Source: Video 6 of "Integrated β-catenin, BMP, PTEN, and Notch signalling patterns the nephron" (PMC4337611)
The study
The authors culture embryonic mouse kidneys, raise or lower β-catenin activity with drugs or mutations, and test how this affects the segments that form along the developing nephron (the kidney's filtering tubule).

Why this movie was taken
It follows a marker of distal nephron cells under different levels of β-catenin signalling. Kidneys were dissected from E12.5 Lgr5+/EGFP-IRES-CreERT2 embryos and cultured on membranes; EGFP reports Lgr5 expression. There are three conditions: control (CTRL, top left), 2 µM IWR1 (tankyrase inhibitor, used to lower β-catenin signalling; top right) and 1.5 µM CHIR (GSK-3β inhibitor, used to raise it; bottom). Each is a pair of panels: apparently brightfield with EGFP in green on the left, and EGFP alone in grey on the right. Live imaging used a 4× objective. The printed clock runs from 0 to 4280 min; about 20 min per frame judging from the frame count. Scale bars 250 µm.

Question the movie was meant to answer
When, where and how strongly does Lgr5-EGFP appear in each condition, and in how many structures?

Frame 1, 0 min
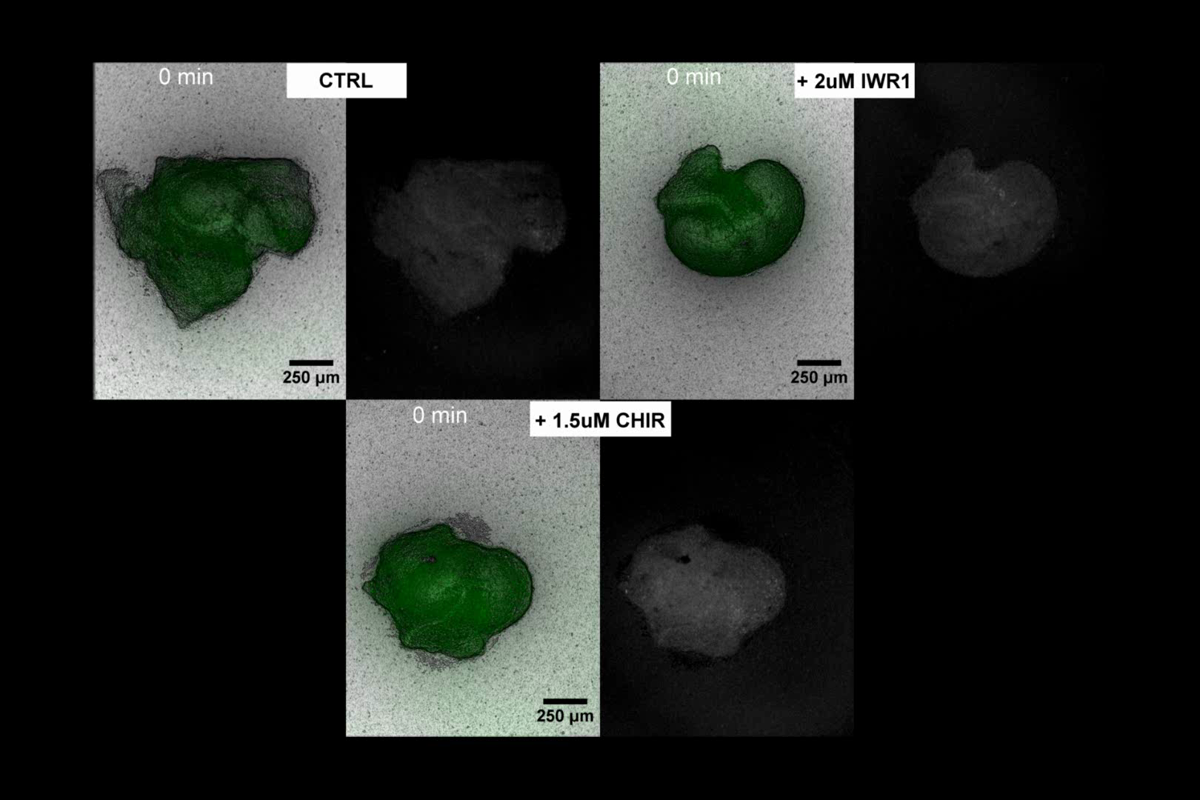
Each explant is an embryonic mouse kidney, in which a branching epithelial tube, the ureteric bud, grows into a mesenchyme that holds the nephron progenitors. From other work, Wnt9b from the bud and then Wnt4 drive clusters of progenitors beside the bud tips to become epithelial. These form renal vesicles, then comma- and S-shaped bodies, whose distal end joins the bud and whose proximal end makes podocytes and proximal tubule. Lgr5, an R-spondin receptor and frequent β-catenin target, marks distal cells of these young nephrons, so EGFP should report when and where that identity arises. IWR1 stabilises Axin and so promotes β-catenin destruction, whereas CHIR blocks GSK-3β and spares β-catenin; the test is whether this signal level sets how much of the nephron becomes distal.

At 0 min no distal domain is recognisable in any kidney. All three explants give only a weak, diffuse signal that follows the whole tissue mass, with a few scattered specks, which is probably autofluorescence rather than Lgr5 transcription. That fits E12.5, when nephron formation is just beginning. The CHIR kidney's slightly higher haze is equally unpatterned, so it is probably not a drug response. The explants differ in shape and attached tissue, which will complicate comparing structure counts.

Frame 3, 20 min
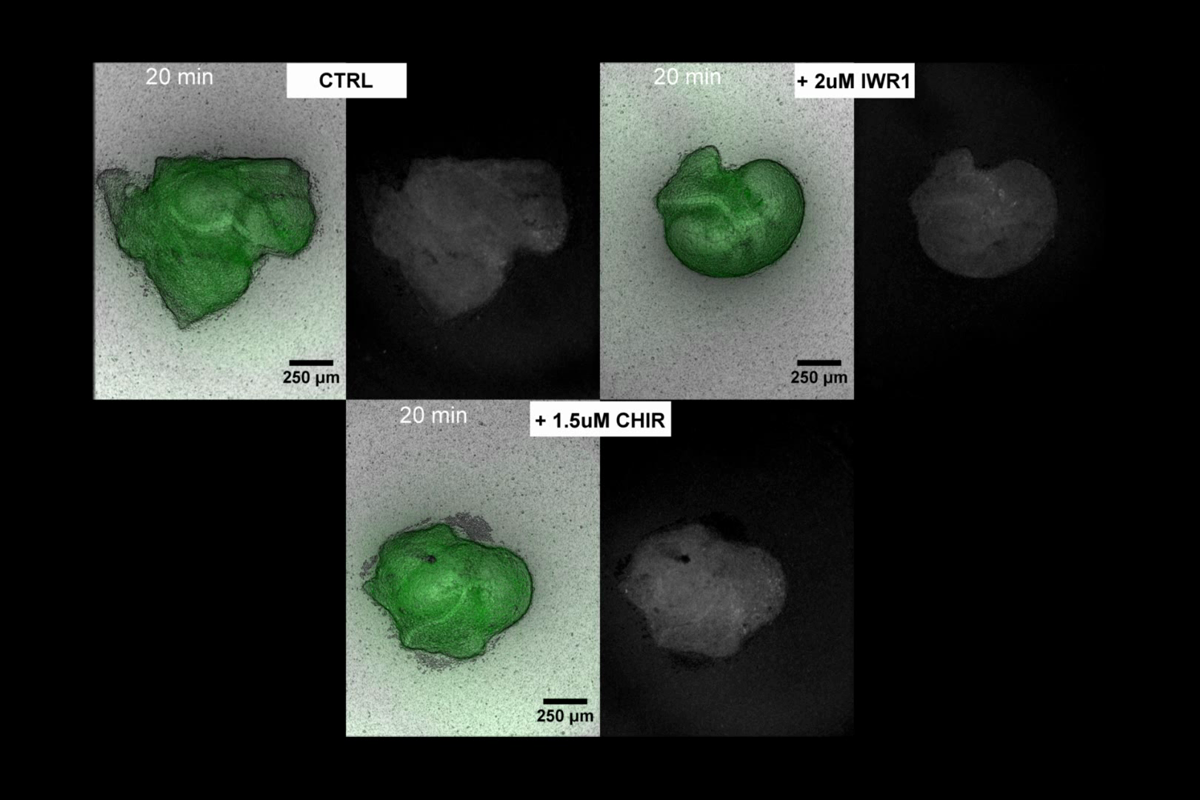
No kidney has visibly started a distal nephron programme in these 20 minutes. In all three, the EGFP signal stays diffuse, with the same few specks and no new focus beside the bud. The haze does brighten everywhere, by roughly a quarter under IWR1 and CHIR and by more than half in the control, but without any pattern, and the empty membrane beside the explants brightens too. The overlay also gains transmitted light under every condition. A rise this fast and this even, in the drug-free kidney as well, is more likely a change of focus, illumination or tissue contact with the membrane than Lgr5 switching on.

The clearer view shows pale, curved bands inside the explants, most obviously in the IWR1 kidney, which are probably ureteric bud epithelium. The outlines have not changed, so neither growth nor a drug effect is evident. That is expected: even if CHIR or IWR1 is already altering β-catenin stability, a reporter response still needs transcription, translation and EGFP maturation, and a distal domain needs nephrons to form first.

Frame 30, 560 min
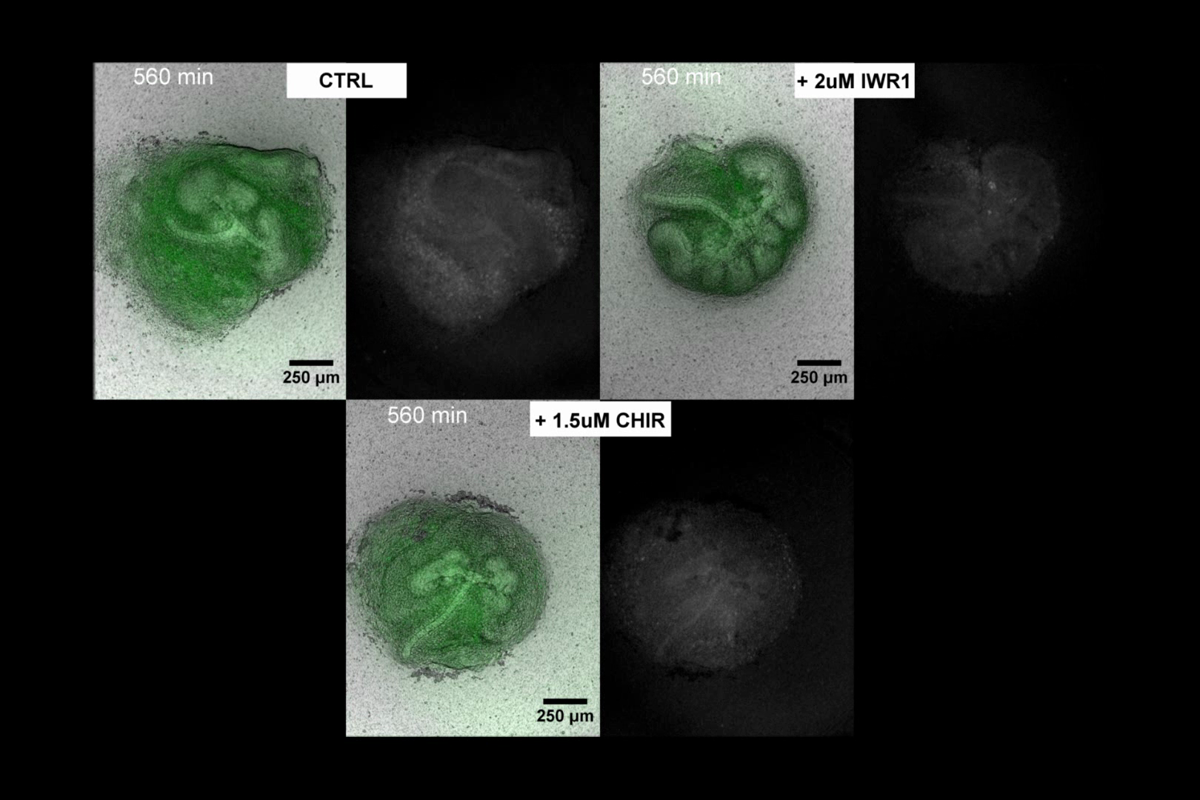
All three kidneys have attached and flattened on the membrane while their ureteric buds kept branching, but none has yet made a recognisable Lgr5 domain. Angular explant outlines became rounder, and loose cells spread outward, most obviously around the control and CHIR tissue. Flattening also makes the bud easier to see, yet its changing shape shows real morphogenesis: the broad tips in the control and CHIR kidneys become more lobed, and the IWR1 bud ends in several rounded lobes near the kidney margin. GDNF from the mesenchyme, acting through Ret, is known to drive such branching. Neither drug has blocked it, though different starting shapes prevent a rate comparison.

The diffuse EGFP-channel signal climbs for the first 100 minutes or so, then declines in all three kidneys as the tissue thins, which fits autofluorescence plus imaging drift better than a reporter response. Fine specks in the control's outer tissue lie away from the bud tips, so they are probably debris or dying cells. Under IWR1, a spot between two peripheral bud branches is only as bright as the scattered specks, too weak to call. New bud tips provide sites for nephron induction, but distal identity is not yet reported, even with CHIR.

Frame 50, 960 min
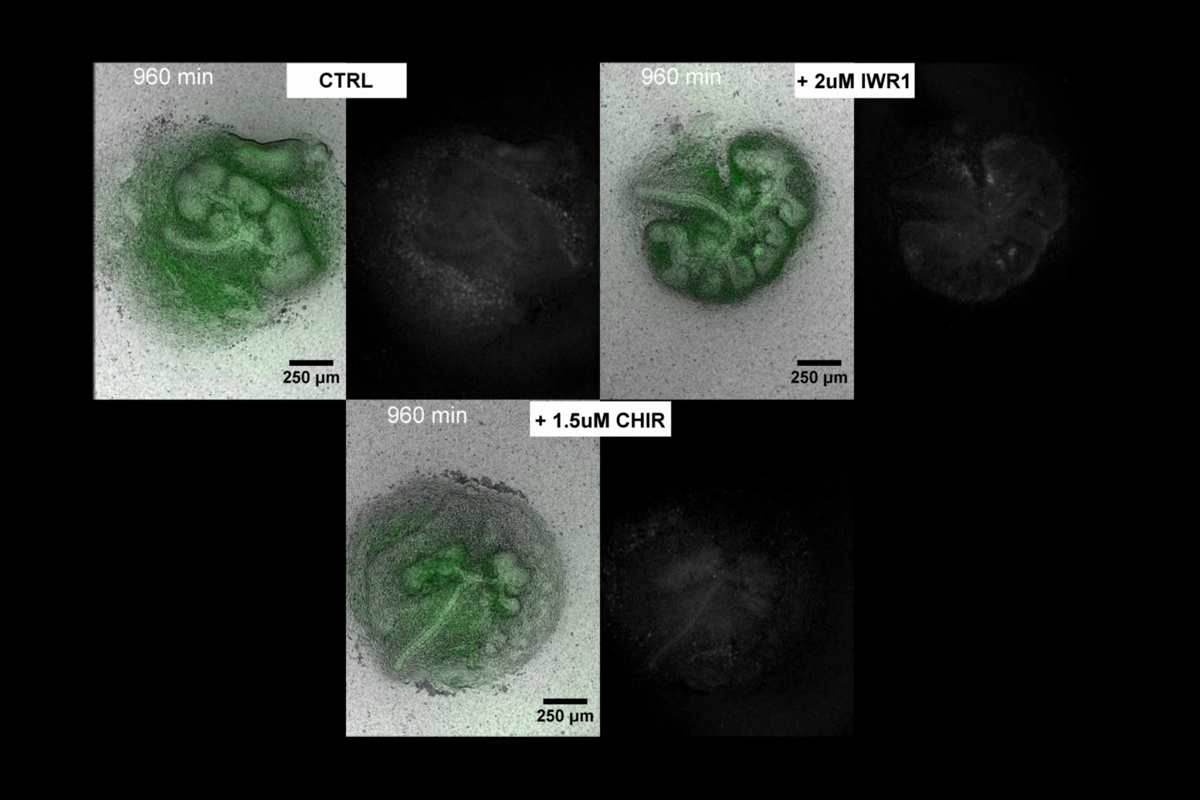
The IWR1 kidney has probably begun its first distal nephron domains. Two small EGFP foci stand out from the haze in the tissue between its peripheral bud branches, one clearly visible in the overlay, and a third is faint. The first rises above the specks by about 600 min and the second by about 700 min; both stay in place and brighten slowly. That position, beside and behind the tips, is where renal vesicles form, so Lgr5 expression is a better explanation than debris. The specks by the cleft where the stalk enters are less convincing, as some were there from the start.

Lgr5 appearing first under IWR1 need not mean that the inhibitor promotes it. This bud was already more branched, so its nephrons may simply be older; at 2 µM, enough β-catenin activity evidently remains to start the programme.

The control bud keeps splitting into rounded lobes without a focus beside them. The CHIR bud reshapes its few tips only modestly while the surrounding mesenchyme spreads and thins, so the remaining haze is strongest in the thicker tissue around the bud. On one flank of that mesenchyme, a few pale, rounded bodies begin to show from about 880 min. They are probably the first mesenchymal condensations, they lie away from the bud tips, and none carries EGFP.

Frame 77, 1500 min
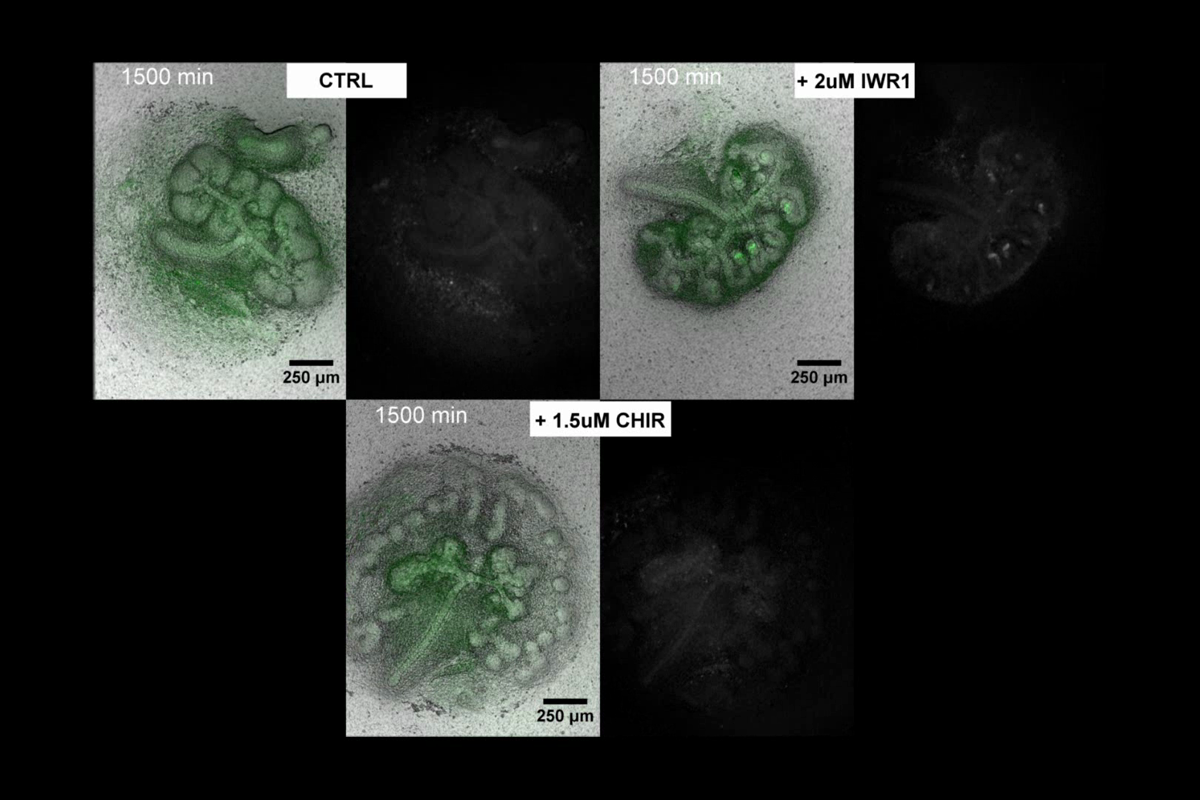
In the CHIR kidney, the peripheral mesenchyme is probably turning into many early nephrons at once. Pale, rounded bodies and a few short rods condense in a ring around the explant, mostly well away from the few bud tips. The first small group on one flank sharpens by about 1060 min, and others follow around the rim until roughly two dozen stand out. Renal vesicles normally form beside bud tips in response to Wnt9b. Blocking GSK-3β can stand in for that signal: in cultured nephron progenitors, high CHIR turns on early nephron genes such as Jag1 and lowers Six2 transcription (PMC7924951). That would explain condensation without a nearby bud. None of these bodies has a distinct EGFP focus, so nephron induction and Lgr5 expression are separable here, at least in time.

In the IWR1 kidney, foci multiply to about half a dozen and brighten beside several bud branches, strengthening the case for real Lgr5 domains. The control kidney now makes its first: one small focus appears from about 1360 min between bud branches, set back from the outer tips, and is clear by 1500 min. That is roughly 800 min after the first IWR1 focus, while the control bud is still adding lobes. The CHIR bud becomes more sharply lobed but gains few branches, perhaps because progenitors are differentiating instead of supporting its growth.

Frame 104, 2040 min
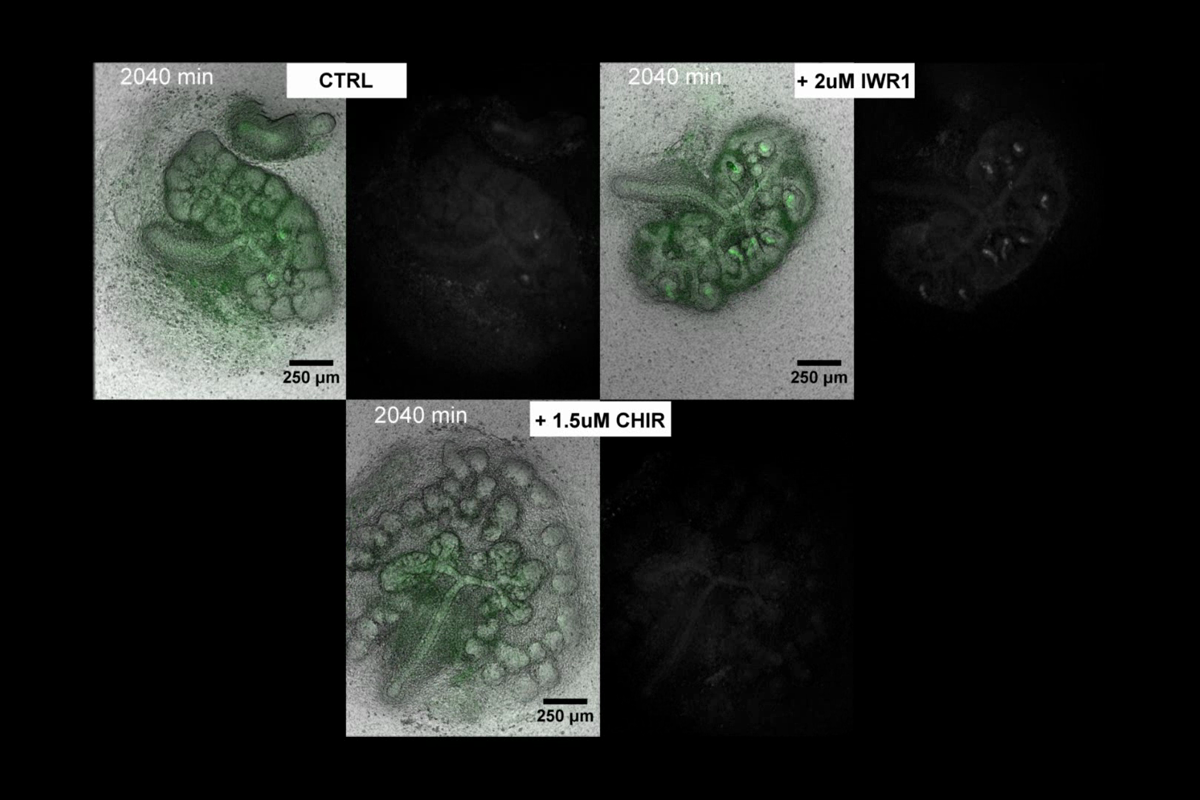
The control kidney now has two distal domains. The focus present at 1500 min brightens in place, and a second appears between bud branches nearer the other pole from about 1660 min and is clear by 1800 min. Both lie set back from the outer tips, where older nephrons would be. The first came roughly 800 min after the first IWR1 focus, a lag that could reflect different starting maturity as much as the drug.

Under IWR1, the Lgr5 domains increase to about eight, and several lengthen into short, curved bars. Each is probably a patch of distal epithelium following the bend of a nephron that is leaving the vesicle stage, so lowered β-catenin activity has stopped neither Lgr5 expression nor shaping.

The CHIR bodies enlarge, gain sharper outlines and crowd together, and some rods give way to rounded clusters. Yet they remain rounded and lack EGFP foci. Sustained β-catenin activity may be holding them short of segment patterning; in mice, stabilised β-catenin in young nephrons keeps progenitor features and blocks all mature segments (PMC6828815). Delayed Lgr5 expression remains possible.

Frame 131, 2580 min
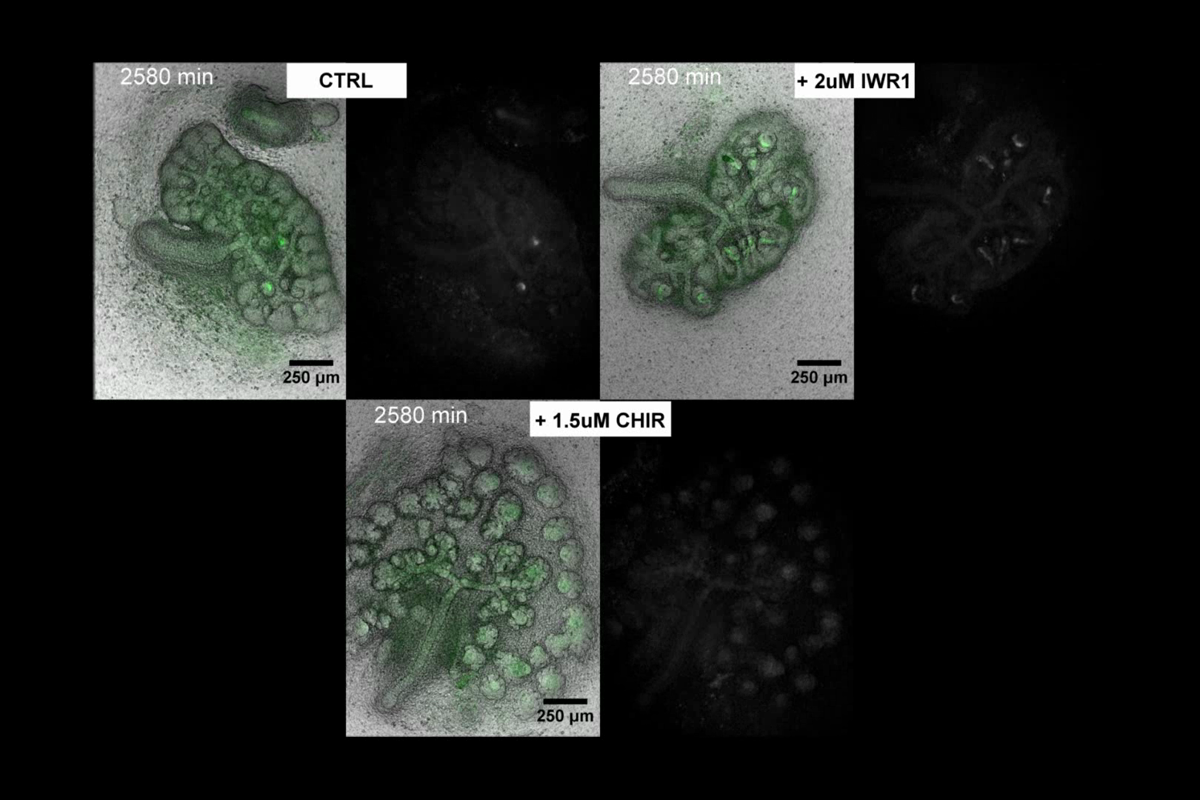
The CHIR kidney's nephron bodies are now switching on Lgr5, many of them together. Signal rises faintly above background in a few peripheral bodies by about 2160 min and in most by about 2300 min, then strengthens steadily until some two dozen glow. Thicker, more autofluorescent tissue could contribute, but the bodies now outshine the bud, which does not brighten, so reporter expression is likelier. Nephrons are therefore delayed in this step rather than blocked.

In several bodies along one rim, EGFP starts as a small patch on the side facing the bud and leaves the outer part dark; the patch then widens until it reaches the middle of the body. So a positional difference probably still exists when Lgr5 comes on, perhaps because a bud signal adds to CHIR there or because those cells are older, although uneven tissue depth could exaggerate it. The bodies also become lumpier without visibly elongating into tubules.

Control nephrons still show only two convincing compact domains, both brighter, with a faint third spot appearing late. Under IWR1, the domains stay restricted and sharpen into arcs and bars as the nephrons bend and lengthen.

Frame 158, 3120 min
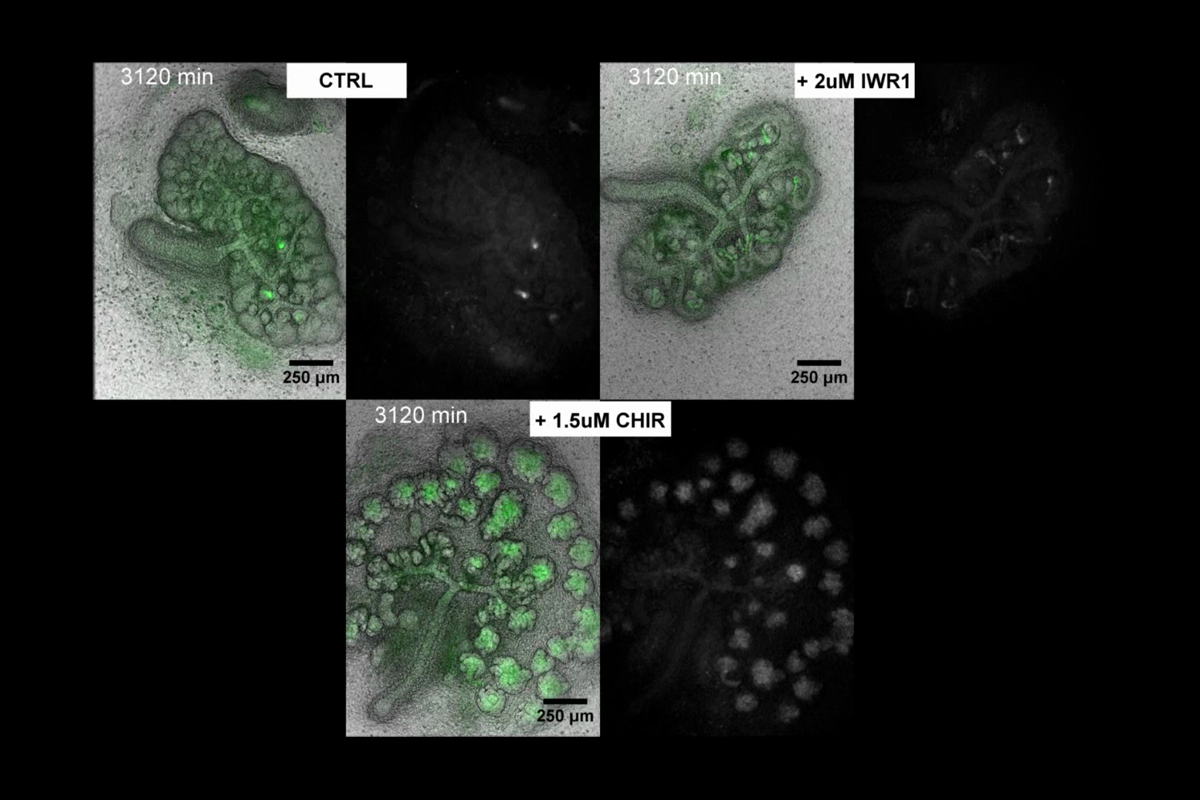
Nearly all the CHIR kidney's nephron bodies are now building up Lgr5-EGFP, which brightens steadily and almost in step around the rim and among the bud branches, some thirty in view. The bud stays dim, which strengthens the case for reporter expression over autofluorescence. The patches that began on one side have spread, so EGFP now fills most of each body. High β-catenin activity throughout each body is probably widening the Lgr5 domain beyond its usual limit, giving broad distal-like identity, though Lgr5 may simply be responding as a β-catenin target. The bodies become deeply lobed, like cauliflowers, without extending tubules. Their epithelium is probably growing and folding without the proximal-distal differences that would organise a nephron. Some bodies on the bud's weakly labelled side remain dark, so the response is not uniform. Stable EGFP may also accumulate without rising transcription.

Under IWR1, the older Lgr5 domains thin into broken arcs and loops, some dimmer than before. The cells are probably being spread along lengthening nephrons, although maturing distal cells may be lowering Lgr5 or leaving focus. A few faint new foci appear nearer the bud, so later nephrons are probably starting.

In the control, both old domains brighten further; one stretches late into a short bar, suggesting its nephron is now elongating. The third domain, inside a rounded body near one pole, is now convincing.

